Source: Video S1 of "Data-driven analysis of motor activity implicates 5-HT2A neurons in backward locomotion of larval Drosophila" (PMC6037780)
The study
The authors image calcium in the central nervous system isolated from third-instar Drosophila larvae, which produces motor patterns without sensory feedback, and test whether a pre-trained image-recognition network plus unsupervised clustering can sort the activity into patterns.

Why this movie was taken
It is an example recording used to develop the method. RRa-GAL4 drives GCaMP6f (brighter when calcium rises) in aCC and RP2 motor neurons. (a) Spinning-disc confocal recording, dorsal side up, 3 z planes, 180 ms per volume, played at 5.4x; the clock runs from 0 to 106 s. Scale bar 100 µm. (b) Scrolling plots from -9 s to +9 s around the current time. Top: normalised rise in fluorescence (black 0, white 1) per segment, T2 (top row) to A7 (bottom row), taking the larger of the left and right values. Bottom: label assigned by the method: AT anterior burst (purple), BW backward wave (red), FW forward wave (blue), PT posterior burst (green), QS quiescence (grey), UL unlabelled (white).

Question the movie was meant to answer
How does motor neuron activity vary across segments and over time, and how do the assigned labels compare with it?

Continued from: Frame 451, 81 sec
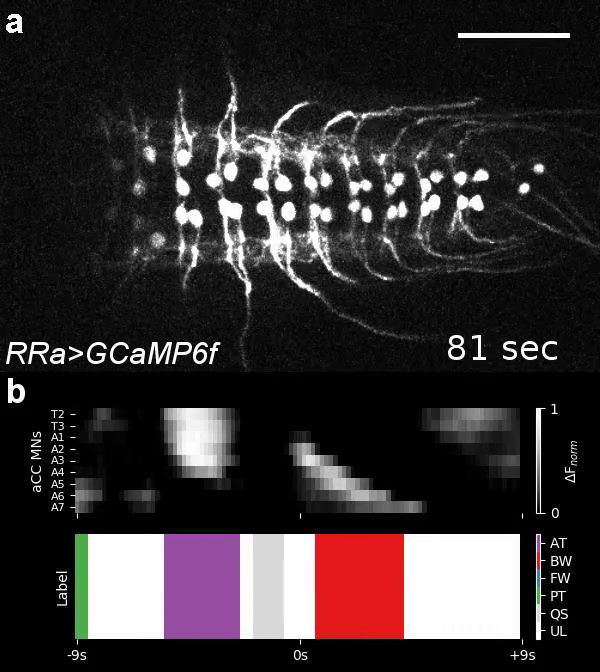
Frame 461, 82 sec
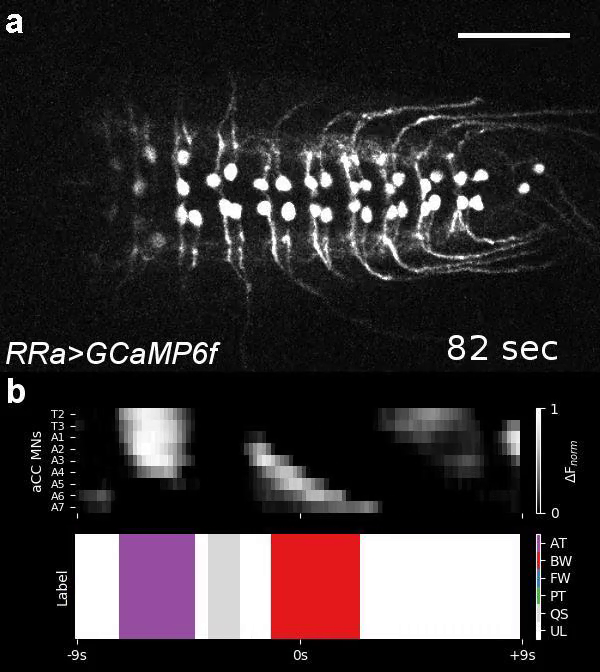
The motor network carries the backward wave into the posterior abdomen. In about 1.8 s the peak has moved from A2 through A3 near 80.9 s and A4 near 81.5 s to A5 at about 82 s, with A6 climbing, at roughly 0.6 s per segment. The neurites follow: those of the thorax and A1 to A2 dim strongly, while nerves and neuropil in the mid and posterior abdomen brighten. Segments behind the front shut off in order, which separates this from the block-like anterior burst and fits excitation running tailward with inhibition or loss of drive trailing it.

The two sides are no longer in step at the tail end. A5, A6 and A7 on one side are already well up by 82 s, while their partners are only starting, a lead of about half a second or more. A7 on the leading side has been rising since about 81 s, before the main front arrives, so drive seems to reach the tail early there. The plot takes the larger side and cannot show this lead. The backward label starts at 81.0 s, once A3 is past its peak.

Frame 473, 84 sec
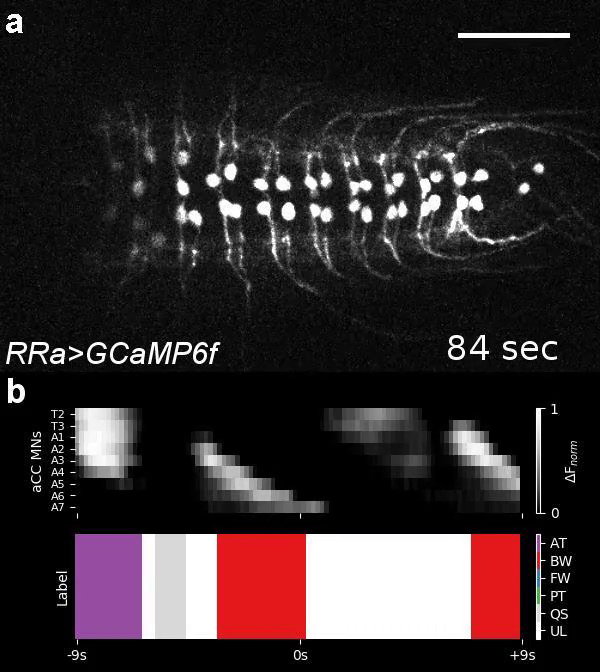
The backward wave reaches the tail. A6 peaks at about 83 s on the leading side and about half a second later on the other, then fades, leaving A7 the most active segment. The nerves leave the same sequence: those of the mid-abdomen, brightest at 82 s, dim on both sides, and the looping A7 nerves become the brightest axons in the cord. Ordered shut-off from front to back again fits excitation with inhibition, or lost drive, trailing it.

A7 fires in two steps. The leading side peaks near 83 s and falls back, and by 84.3 s both sides are rising together. A7's response is real but modest: its nerves reach only about a third to a half of their brightness in the posterior bursts, in line with the moderate plotted rise. A backward wave therefore appears to drive A7 less than the tail's own bursts do, perhaps because its premotor input is weaker or because A7 is only briefly engaged at the end of the sequence. The backward label is about to end at 84.6 s, while A7 is still active.

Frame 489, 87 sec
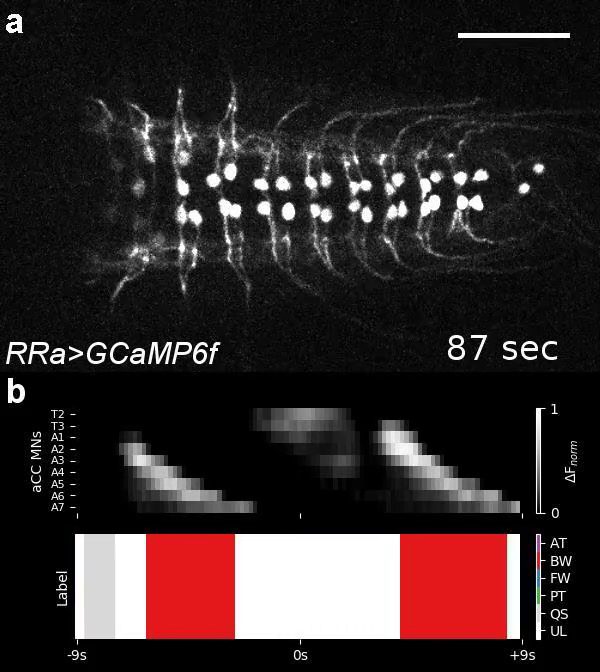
The front of the cord becomes active, one side first, as the backward wave leaves the tail. A7 gives a last bilateral peak near 84.8 s and has largely fallen by 85.5 s. From about 85.2 s T2, T3 and then A1 rise on one side; their partners in T2 and T3 follow only from about 86.2 s. By 87 s T3 on the first side is past its peak and falling while the second side reaches its own, so the lead passes across the midline. T2 reaches only about half its level in the anterior bursts, and A1 is weaker.

A prolonged, moderate and asymmetric thoracic event of this kind resembles the patterns that other studies of isolated cords call fictive head sweeps (PMC9018013) and compare with turning (PMC4637366). Whether it is released by the tail's silence or arises independently in the thorax cannot be told, since the two times nearly coincide. The plot keeps only the larger side and so shows a smooth, weak rise. The method leaves the event unlabelled; none of its categories describes left-right asymmetry.

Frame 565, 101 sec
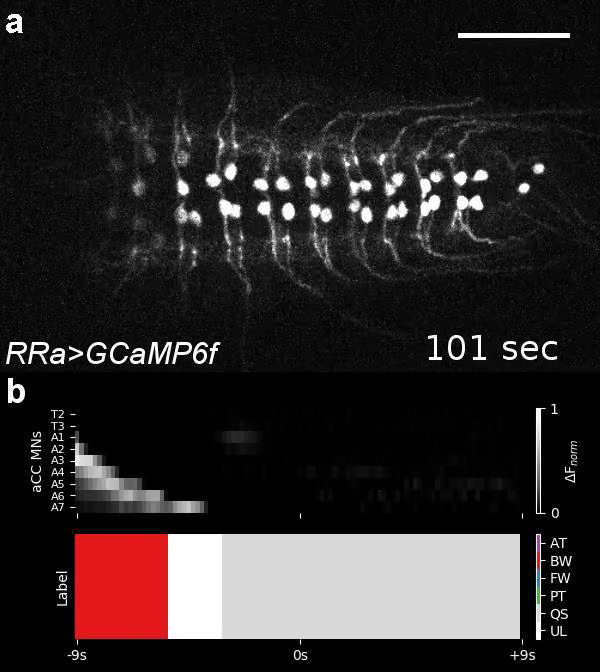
The motor network ends a one-sided anterior event, completes its second backward wave, and returns to rest. Until about 89 s T3 stays active on one side and A1 to A4 join weakly on that side alone, unlabelled by the method. The wave then starts on both sides: T3 and A1 peak near 90.8 s, A2 near 91.3 s, A3 near 91.9 s, A4 near 92.6 s and A5 from about 93 s, roughly 0.6 s per segment, with little T2 activity. One side leads in A5 by almost a second, and A7 on that side has a first peak near 93.7 s before both sides peak at about 96.1 s. A7 peaks after A6 has faded and more strongly than in the first wave, so the wave reaches the tail. The backward label stops at about 95.5 s, before that peak.

After A7 ends, A1 and more faintly A2 rise near 98 s, with the A1 nerve brightening mainly on one side, and no wave follows. T2 stays quiet, so tail shut-off does not reliably release a thoracic event. The method counts this weak event as quiescence. Rest may reflect fading premotor drive or persistent inhibition.

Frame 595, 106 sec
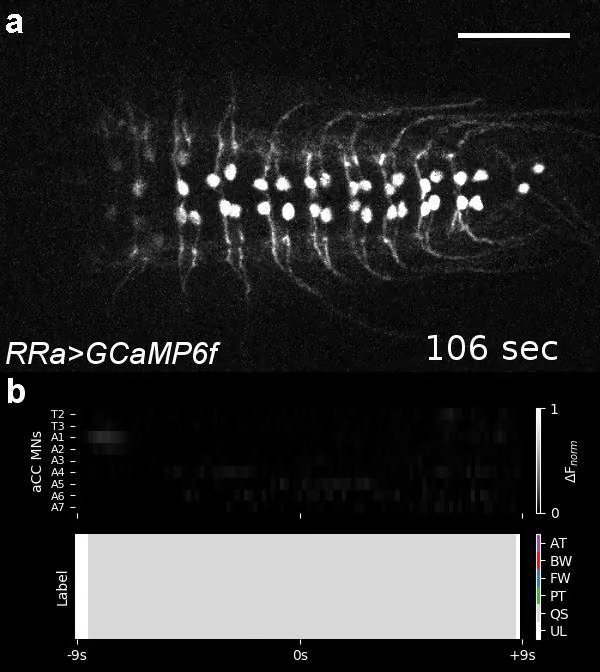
The motor network stays at rest for the last 5 s. A1 neurites dim, mainly on the side that was active near 98 s, as calcium from that brief event clears, and no group of segments fires together. Posterior nerves and neuropil do not brighten between 101 and 106 s. The cell bodies keep their resting glow, and the faint neurite signal is stable, so the low plotted rise reflects absent firing rather than lost reporter.

A4 flickers weakly from about 103 to 104 s and A5 intermittently from about 105 s. That order runs tailward, but both are below a tenth of the plotted scale and have no clear counterpart in the neurites, so noise or subthreshold drive is the most that can be said. Quiescence therefore fits this interval, and here the neurites agree with the plot, because no recent burst has raised its reference. Long rests on both sides of the active bouts suggest central drive is episodic.

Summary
In the isolated cord, central circuits drive the aCC and RP2 motor neurons without sensory feedback, and GCaMP6f reports the resulting calcium. Activity came in bouts between long rests: about -7 to 18.7 s, 39 to 56 s and 99 s to the end. Posterior bursts led by A7 occurred just before the start, then near 19-23, 36.5-39, 56-60, 68.6-72.4 and 72.7-74.4 s. All but one stalled around A5 or A4. The one at 56 s fed a forward wave that reached T2 at about 67 s. A quicker forward-ordered wave ran from faint A7 and A6 activity at 33.4 s to T2 near 35.7 s. Strong anterior bursts peaked near 28.4, 31.5 and 76.8 s; the first grew from one-sided activity, and the last shrank back to the thorax. A backward wave grew out of that thoracic activity and reached A7 by 85 s, and a second ran from T3 and A1 at 90 s to A7 at 96 s. Weaker thoracic events were often one-sided. Ordered recruitment with trailing shut-off fits premotor excitation with inhibition or loss of drive behind it, but motor neuron calcium alone cannot separate these.

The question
The movie clearly shows that activity varies across segments, sides and time: rest (46 and 106 s), posterior bursts (71 s), anterior bursts (77 s), a forward wave (64 s) and a backward wave (82 s). The labels name the core of isolated strong events correctly but cut their edges: the forward label stops before T2 peaks, and the backward labels start late and end before A7. They do worse when events follow closely. The plotted rise behaves like neurite fluorescence minus its mean over the preceding three or four seconds, so sustained or repeated firing fades from it. Strong bursts at 31.5 and 74 s are unlabelled, and the passage of the quick wave near 35 s, and thoracic firing near 79 s, are called quiescence. Taking the larger side also hides left-right differences, and no label describes them. One preparation, without independent expert labels, cannot give accuracy.

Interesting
1. Only one of six posterior bursts became a forward wave. A recruitment threshold around A5 and A4 could gate propagation. The count is fairly firm for this movie, although the last two could be called one interrupted burst; the mechanism is a guess. Graded optogenetic activation of posterior premotor neurons, with inhibitory neurons intact or silenced, would test it.

2. Every tail ignition within the movie came with or within about 1.5 s after a brief thoracic pulse (near 18.7, 36.4, 55.9, 67.5 and 72 s), on both sides in two cases and on the same single side in three. Thorax and tail may share a start signal. The timing is well supported here, but five cases cannot show cause. Recording more preparations, and silencing thoracic or tail circuits separately, would test it.

3. Direction did not fix wave speed. The backward waves took about 0.6-0.7 s per segment through the abdomen and the main forward wave a little over 1 s, but the quick forward-ordered wave took about 0.45 s from A3 to T2. Isolated cords usually show longer-lasting forward than backward waves (PMC4637366). Circuit state, such as recent anterior firing, may change the speed. Four waves are too few to establish this; many waves sorted by what preceded them would test it.

4. Several anterior events were one-sided or led by one side (23-26, 67-68, 72 and 85-89 s), and one side led at the tail in both backward waves. Anterior asymmetry of this kind has been likened to turning (PMC4637366, PMC9018013). The asymmetry is well supported; its behavioural meaning is a guess. Separate left and right traces, compared with unilateral stimulation and intact behaviour, would test it.

